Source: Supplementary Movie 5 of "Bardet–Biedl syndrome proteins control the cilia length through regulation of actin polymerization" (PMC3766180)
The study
The authors culture primary renal medullary cells from wild-type mice and from mice lacking Bbs4 or Bbs6, and ask what BBS proteins do in cell behaviour, the actin cytoskeleton and primary cilia.

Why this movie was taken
It belongs to a set (Movies 4–6 in the text; 3–5 in a figure legend) following actin in living wild-type and Bbs4-/- cells. The file has no descriptive caption or label, so whether these cells are wild-type or Bbs4-/- is unsure. Non-confluent cells on glass were made to express actin-GFP (CellLight BacMam) and filmed 48 h later on a confocal microscope with a 40x water objective. Single greyscale panel; brightness reports actin-GFP, both filamentous and unassembled. No drug treatment is mentioned for this set. The methods give one image every 30 s for 1 h; this file has 90 frames, so its exact duration is unsure. No clock or scale bar is seen in the frames checked.

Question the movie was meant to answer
How is actin distributed in these living cells, and where and how do actin structures change over time?

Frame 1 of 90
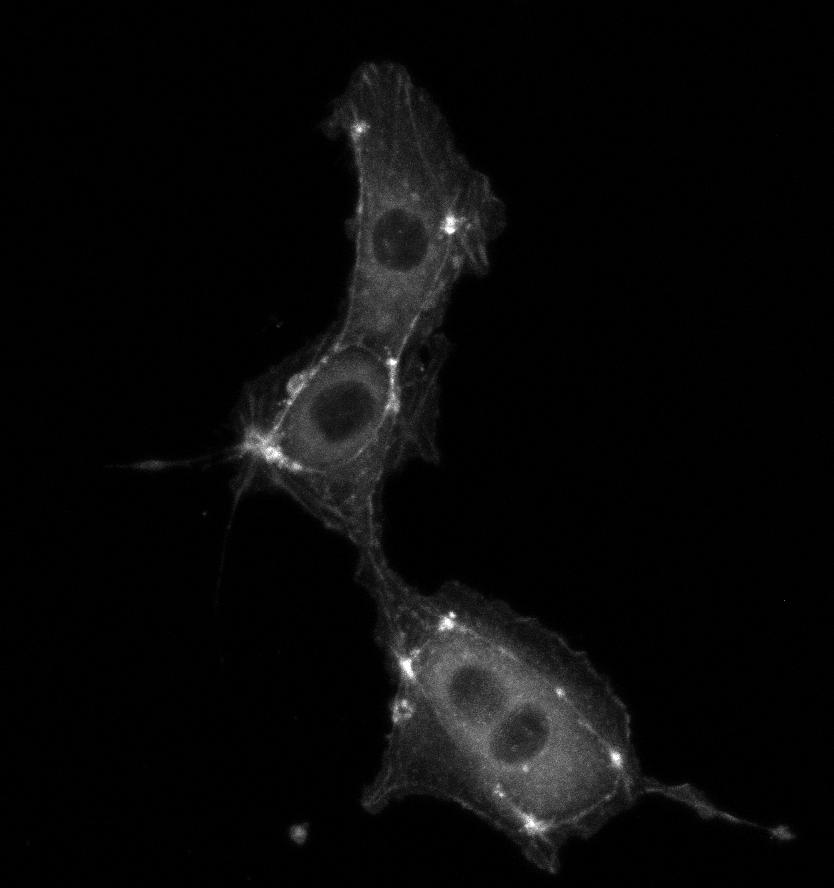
Primary kidney medullary epithelial cells, sparse enough to have free edges, are dividing their actin between a soluble reserve and several filament networks. In cells generally, monomers add to filament ends under the membrane and push thin lamellae outward, while myosin-bound bundles anchored at adhesions pull inward; constant disassembly refills the reserve. BBS4 is best known as part of the BBSome, which moves membrane proteins to and from cilia, and the experiment asks whether its loss also alters actin. The genotype here is uncertain, and cilia are not labelled.

The cells are spread and polarised, linked in a short chain. Actin-GFP fills the thick perinuclear cytoplasm as a haze, probably largely unassembled actin, and is low in the nuclei. Cables outline the cell bodies and meet at intense foci, probably where contractile bundles converge on adhesions or junctions, though ruffles or actin-coated vesicles could also look like this. Beyond the cables lie thin, faint lamellae, some ribbed with fine bundles. The lower body holds two nuclei with no visible actin border between them, suggesting one binucleate cell. A narrow, bundle-filled bridge joins it to the upper cells, and long thin processes, perhaps retraction fibres, reach onto bare glass. One frame cannot show which edges are advancing.

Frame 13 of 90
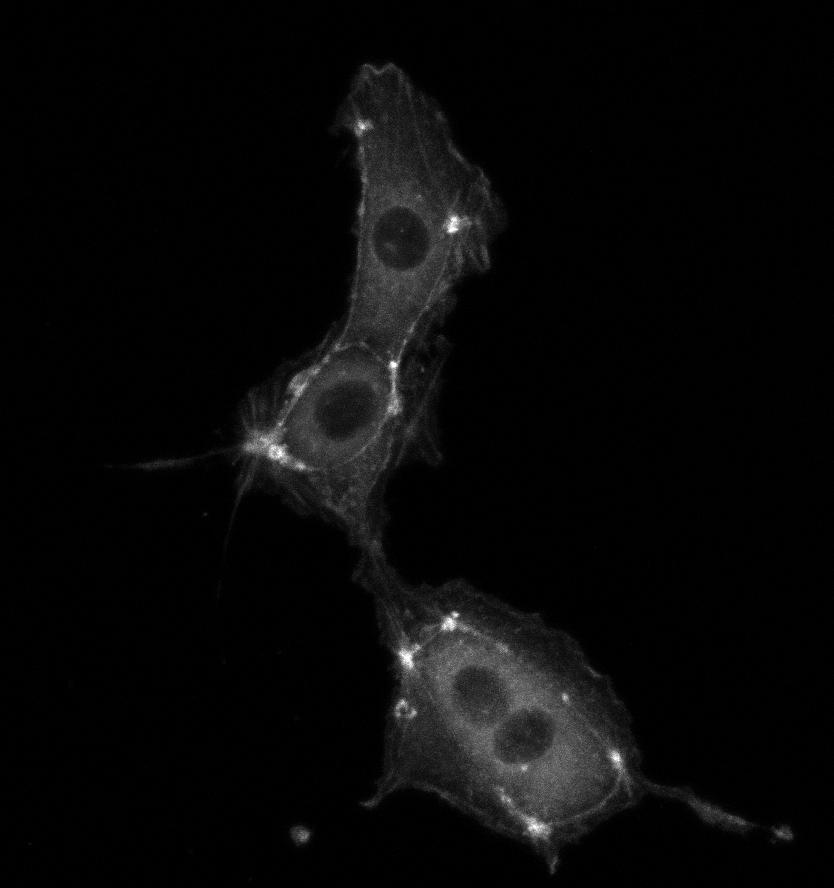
The cells are remodelling their thin margins while the contractile framework inside stays put. Actin probably keeps assembling behind the membrane and pushing short protrusions that fail to stick, then fold or are drawn back. The upper cell's flank lamella briefly spreads into an angular corner, then draws in with a brighter edge, and its tip also gains a bright, scalloped rim; the binucleate cell's broad lamella reshapes its ruffled edge with little net advance. That cell's lower corner behaves differently, narrowing from a blunt lobe to a thin spike, probably because contraction pulls the sides in around a remaining adhesion.

The bright foci and perinuclear cables persist with only small shifts, which favours anchored bundle junctions over transient ruffles. The small ring beside the binucleate cell also lasts, longer than a typical macropinosome's actin coat if frames are 30 s apart. The swelling on this cell's long process stretches toward its tip, so the process may be more than a passive retraction fibre. The cells have not migrated appreciably.

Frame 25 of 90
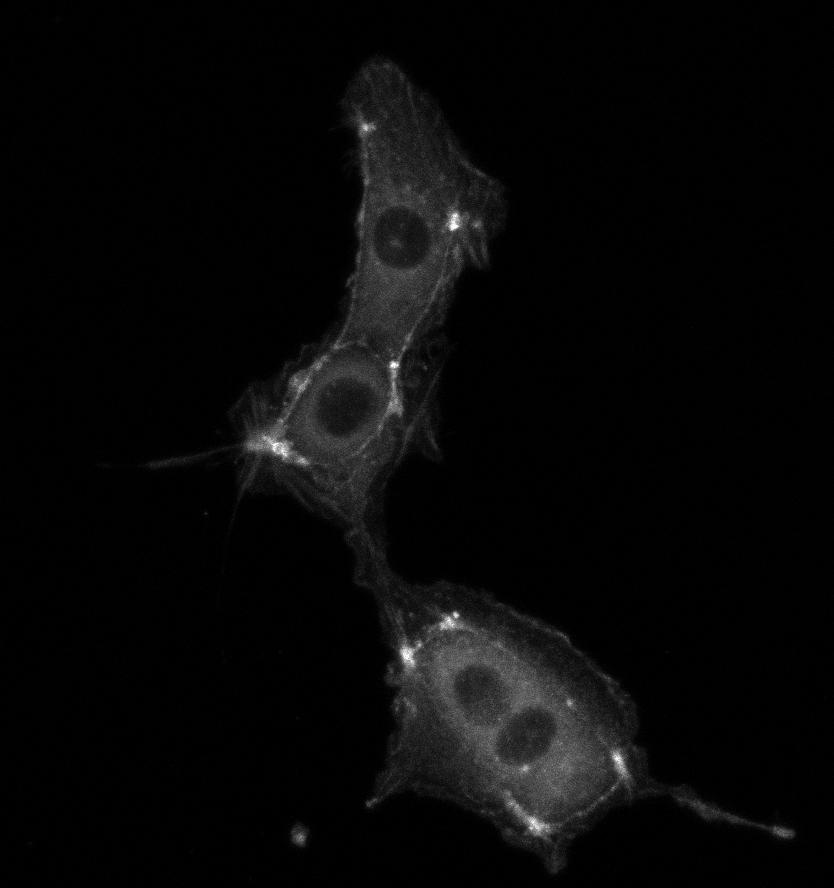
The cells keep turning over actin at their edges, and one long-lived cortical structure is now coming apart. The ring beside the binucleate cell stays bright at first, then loses actin from about mid-interval until only a faint loop remains, while small ruffles appear along the neighbouring edge. Actin is probably disassembling there faster than it is added. An actin-coated vesicle shedding its coat, a collapsing ruffle or a podosome-like ring could each fit, and movement out of the focal plane could add to the dimming.

The upper cell's tip goes through a protrusion and folding cycle: a thin lamella briefly pushes past the scalloped rim, then draws back as a thick actin rim gathers along one corner, and the rim fades into a smooth, dim cap. Inside that cell's nuclear outline a small actin spot slowly brightens, either actin gathering in the nucleus or cytoplasmic actin held in a fold of its envelope.

The binucleate cell's lowest point, a thin spike before, widens back into a lobe, so that narrowing was reversible. In its long process, the swelling thins as actin extends to the tip, probably by redistribution. The main foci and cables change little and the cell bodies stay put, so edge turnover still produces no migration.

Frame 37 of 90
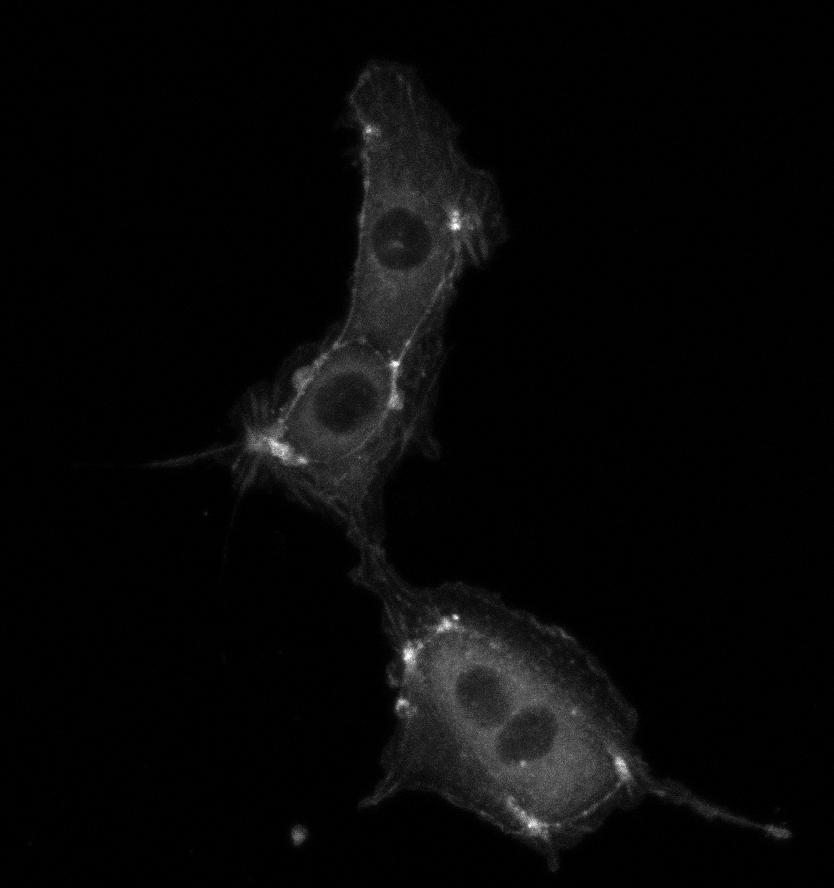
Actin is being rebuilt at a spot on the binucleate cell's margin where it had just been lost. Beside this cell, where only a faint loop remained, actin gathers again around mid-interval and brightens into a small, partly open ring. That weakens the idea of a vesicle shedding its coat once. Repeated local assembly fits better, perhaps a recurring ruffle folding into a cup, although a second vesicle or a podosome-like ring is still possible. A second, fainter loop persists on the margin between this ring and the nearest focus, so the whole stretch is ruffling.

The same cell's broad lamella starts with a thin, fairly continuous actin rim, which breaks into short, irregular segments while the edge gains almost no ground. Stretches of edge are probably folding back. The lowest lobe narrows to a spike for the second time, probably as its sides retract around an attached tip.

The middle cell's flank swelling, present since the start, rounds up again, so it is not a simple short-lived bleb; the spur on the opposite side becomes blunter. The actin spot within the upper cell's nuclear outline grows clearly brighter than the surrounding nucleus.

The foci, perinuclear cables and bridge persist, so the anchored framework outlasts these edge structures and the cells stay in place.

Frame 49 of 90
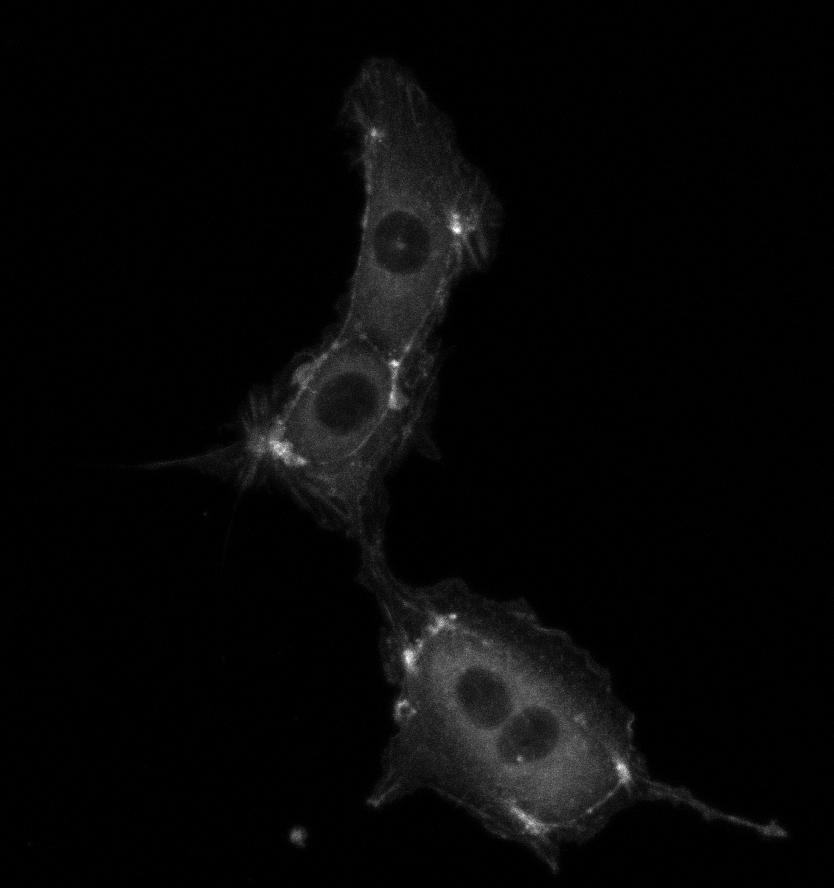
The binucleate cell takes its marginal ring apart and rebuilds it within this one interval. The compact ring first opens into a wide, uneven, dim loop, then actin returns and closes it again as a small bright ring by the end. A loss and recovery lasting about a dozen frames supports a recurring ruffle or cup, though a podosome-like ring remains possible. The same cell's broad lamella pushes out short local bursts: bright rim segments shift along the margin, and the edge ends scalloped into small lobes with little net advance. The lowest point stays narrow, its base broadening slightly.

The middle cell makes a more lasting gain. A thin lamella spreads at the base of the long process that leaves its large focus, filling the angle beside it, probably because the process gives new membrane an attached track.

The upper cell's tip fans out slightly into fine ribs, while its side cables become less continuous. The actin spot in its nuclear outline holds its brightness, although overall signal declines. Near the bridge, one of the binucleate cell's two foci begins to stretch into a beaded arm toward the other, so these anchors are being remodelled while the rest of the framework holds. The bridge slims slightly but does not break.

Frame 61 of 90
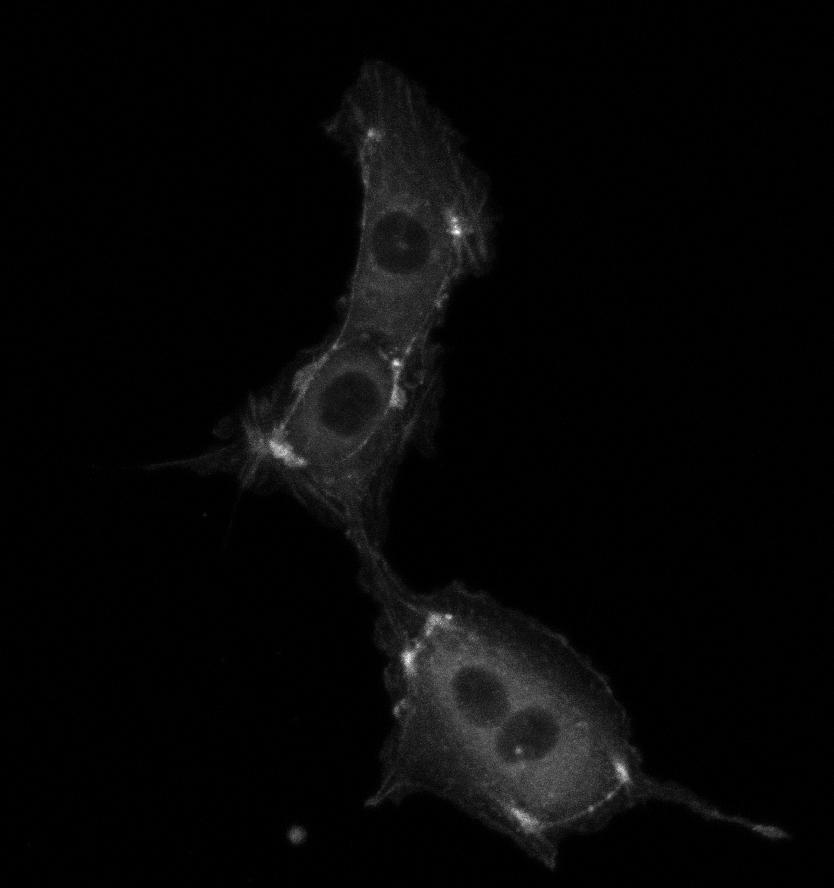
The upper cell is now shifting its protrusion around its tip, while its flank pulls in. One corner of the tip draws out into a pointed extension, and the fan-shaped lamella beside the flank focus narrows as long, fine bundles become clearer along that side. New assembly probably favours the tip corner, while contraction or weak adhesion lets the flank edge fold back. The actin spot within this cell's nuclear outline, steady before, now fades.

The binucleate cell's broad lamella becomes smoother, with thin rim segments brightening and fading along it but no outward gain. Its ring stays bright until late, then dims to a faint loop with one brighter side, a third loss of actin at the same site. The lowest point broadens into a wedge, another reversal. Near the bridge, the beaded arm from one focus lengthens toward its partner, probably by filaments being drawn into line between two anchors. A separate actin spot that lay in the cytoplasm beside one nucleus moves over the nuclear outline without brightening, so it probably sits above, below or in a groove of the nucleus.

The middle cell adds a small rounded flap near its large focus, beside the lamella it has just spread, while its second, finer process shortens toward the body. The bridge holds and the cells stay in place.

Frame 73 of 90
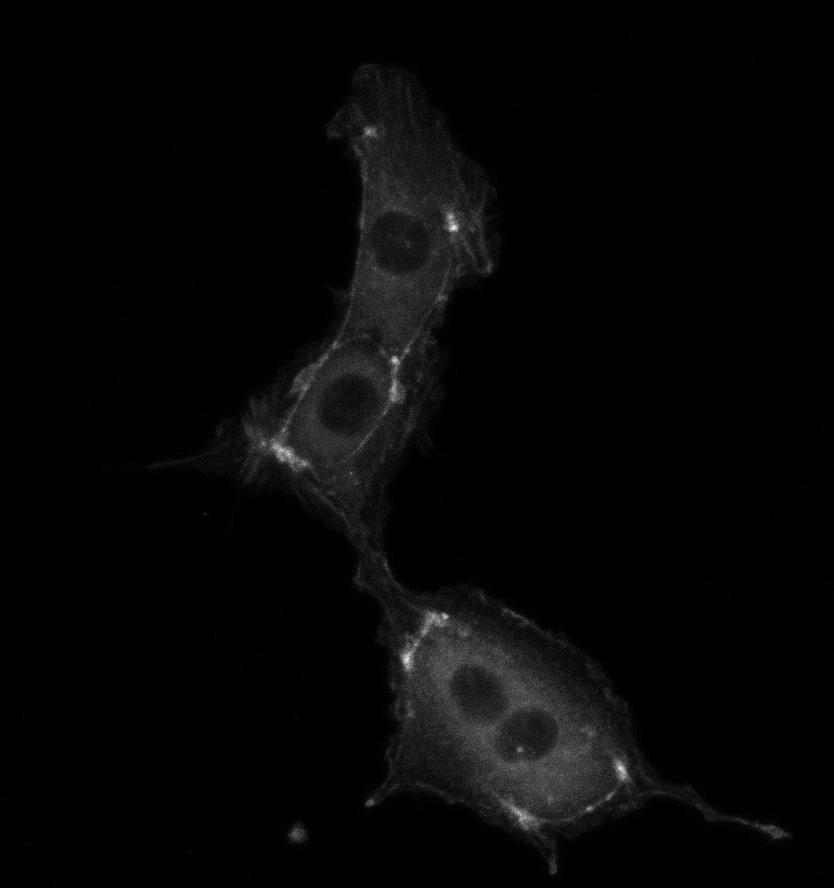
The binucleate cell repeats its edge cycle. Its broad lamella scallops early on, smooths behind a thin, nearly continuous actin rim, then breaks up again without lasting advance. Actin assembly and edge folding probably alternate here because new protrusions do not attach firmly. The lowest wedge narrows to a spike for a third time, and the edge beside it bows inward between two pointed corners, as expected if tension draws the membrane in between attached tips. The ring-forming site passes through an irregular ruffle to a compact loop, then fades to small remnants, further favouring a recurring ruffle or cup.

The upper cell's flank spreads into a corner and later a rounded lobe, so its earlier narrowing was temporary. Its tip corner stops extending and curls into a small hook, probably a folding protrusion. A small flap widens one side of the bridge. The main foci still hold, and the cells remain in place.

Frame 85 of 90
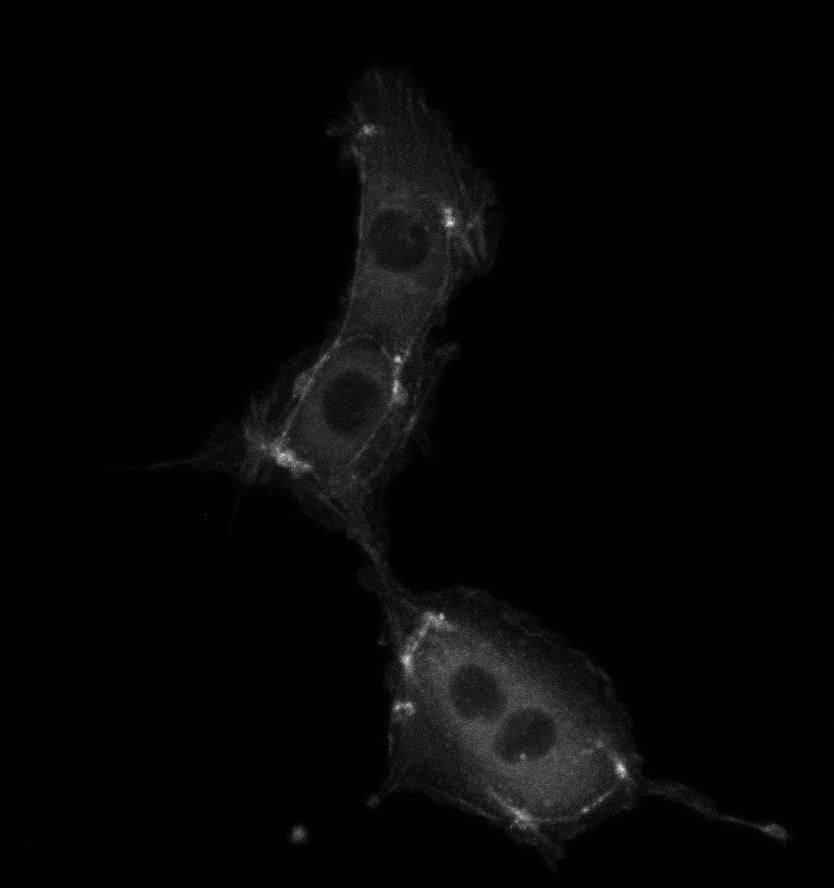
The binucleate cell is rebuilding actin yet again at its ring-forming site. From faint remnants, one bright spot appears around mid-interval, then a second beside it, and the two become joined by a short arch. This return to the same stretch of margin strengthens the case for locally recurring assembly, probably a ruffle folding into a cup, though a podosome-like structure is not excluded. The cell's broad lamella runs through another cycle: its scalloped edge smooths behind a thin, nearly continuous rim, which then fades and breaks up without gaining ground. The lowest spike broadens, pinches to a narrow stalk, and is widening into a faint wedge again. The strand between the two foci near the bridge persists as a row of beads.

The middle cell extends a new pointed protrusion on its flank away from the large focus. It rises from the end of a long bundle that has lain along this side for much of the movie, which may support it.

The upper cell's front becomes more ragged and ribbed, but its hooked corner stays extended with an actin-rich point, so this fold has not been withdrawn. The actin spot in its nuclear outline is now hardly distinguishable. The bridge's flap shrinks and the bridge narrows, while the cell bodies stay in place.

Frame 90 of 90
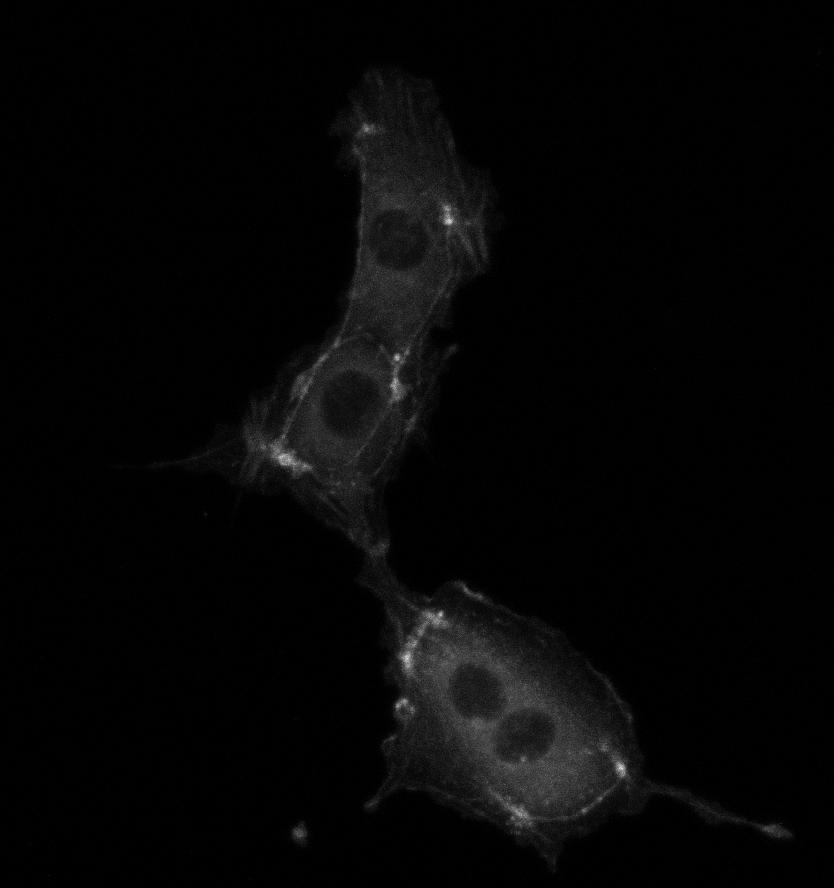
The binucleate cell completes another actin ring at its recurring site and starts a new burst of assembly along its broad lamella. The arch joining two spots curves round and closes within about three frames, leaving a small ring with a dark centre. Closure from an arch fits a ruffle curling into a cup, although a podosome-like ring would look similar and no uptake is seen. Just below it, the margin puffs out a small, thin-rimmed lobe.

On the broad lamella, faint broken segments give way to brighter rims, first near the bridge, where the edge rises into a corner, then toward the long process. Assembly is probably resuming in patches, as in earlier cycles.

The middle cell's new pointed protrusion condenses: actin gathers into a compact, bright tip within about two frames, then dims as the protrusion slims, as expected if an unanchored protrusion folds up on itself. A bright actin band also gathers across the narrow upper end of the bridge, perhaps local contraction or a fold.

Through the last frame, the cables and bridge persist and the cells stay put: edge actin turns over quickly around a slower framework. Without the genotype or a matched cell, this behaviour cannot be tied to BBS4.

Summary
These kidney cells hold a slowly changing contractile framework while rapidly remodelling actin at their margins. In cells generally, filament assembly pushes lamellae outward, myosin-bound bundles pull inward, and disassembly refills a soluble pool. Here perinuclear cables and most bright foci persist from frame 1 to 90, about 45 min if frames are 30 s apart.

The binucleate cell's broad lamella repeatedly scallops, smooths behind a thin actin rim and breaks up (clearest in frames 37–90), and its edge ends where it began, probably because new protrusions attach weakly. Its lowest lobe narrows to a spike near frames 13, 37 and 73 and widens between, so these retractions reverse. An actin ring on its margin fades by frame 25, re-forms by 37, opens near 43, closes by 49, dims by 61, is nearly lost by 73, and closes from an arch by 90. The upper cell's tip and flank also spread and fold. The middle cell spreads a lasting lamella along one process (frames 33–49), while a finer process shortens. The bridge survives, and no nucleus moves more than about a fifth of its width. Mean signal falls by about a third, smoothly, probably largely bleaching.

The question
Partly answered. Actin-GFP is spread through the thick cytoplasm, low in nuclei apart from one transient spot, and concentrated in perinuclear cables and a few intense foci, with fine bundles in lamellae and bridge. Change is concentrated at free edges: the binucleate cell's lamella, lowest lobe and ring site, the upper cell's tip and flank, and the middle cell's processes. Cables mostly persist, but two foci near the bridge slowly become joined.

The movie does not separate filamentous from unassembled actin, identify the foci, or show molecular turnover within stable structures. Without genotype or a matched cell, it cannot show what BBS4 contributes.

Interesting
1. The binucleate cell rebuilds an actin ring at nearly the same margin site, with losses near frames 27, 43 and 61, about 8–9 min apart if frames are 30 s apart. This could mark a local assembly hotspot, such as cup-forming ruffles. Recurrence is fairly certain, identity is not. In Dictyostelium, cups grow, move and fade, and closed macropinosomes keep their actin coat only some seconds [PMC7616836]. Faster z-stacks with a membrane marker, fluid dextran and cortactin staining would separate cups from podosome-like rings.

2. An actin spot within the upper cell's nuclear outline brightens relative to the nucleus from frame 1 to about 37–49, then fades almost completely by 85. Intranuclear actin clusters form after DNA damage [PMC4577826], and signalling can trigger transient nuclear filaments [PMC6872576], so imaging stress is one possible cause. A fold of the nuclear envelope is equally possible; another movie of this set shows an actin-rich bar crossing a nucleus, and a spot beside a binucleate-cell nucleus here merely slides over it and back. The rise and fall is fairly certain, the location is not. A lamina marker with z-stacks and a nuclear actin probe would decide.

3. Two foci near the bridge, joined only faintly in frame 1, become linked by a beaded actin strand, which builds gradually from about frame 37 to 73 as one focus stretches toward the other. Tension may be aligning filaments between anchors. I am fairly sure of the link, less of the cause. Myosin and paxillin imaging, laser cutting and myosin inhibition would test it.

4. One cell has two nuclei, perhaps from failed cytokinesis or fusion. BBS6 has been reported as a centrosomal protein required for cytokinesis (work cited in [PMC5534436]), but one cell of unknown genotype supports no conclusion. Binucleation is fairly sure; a junction stain would confirm it, and counts across genotypes with division time-lapse would test its origin.

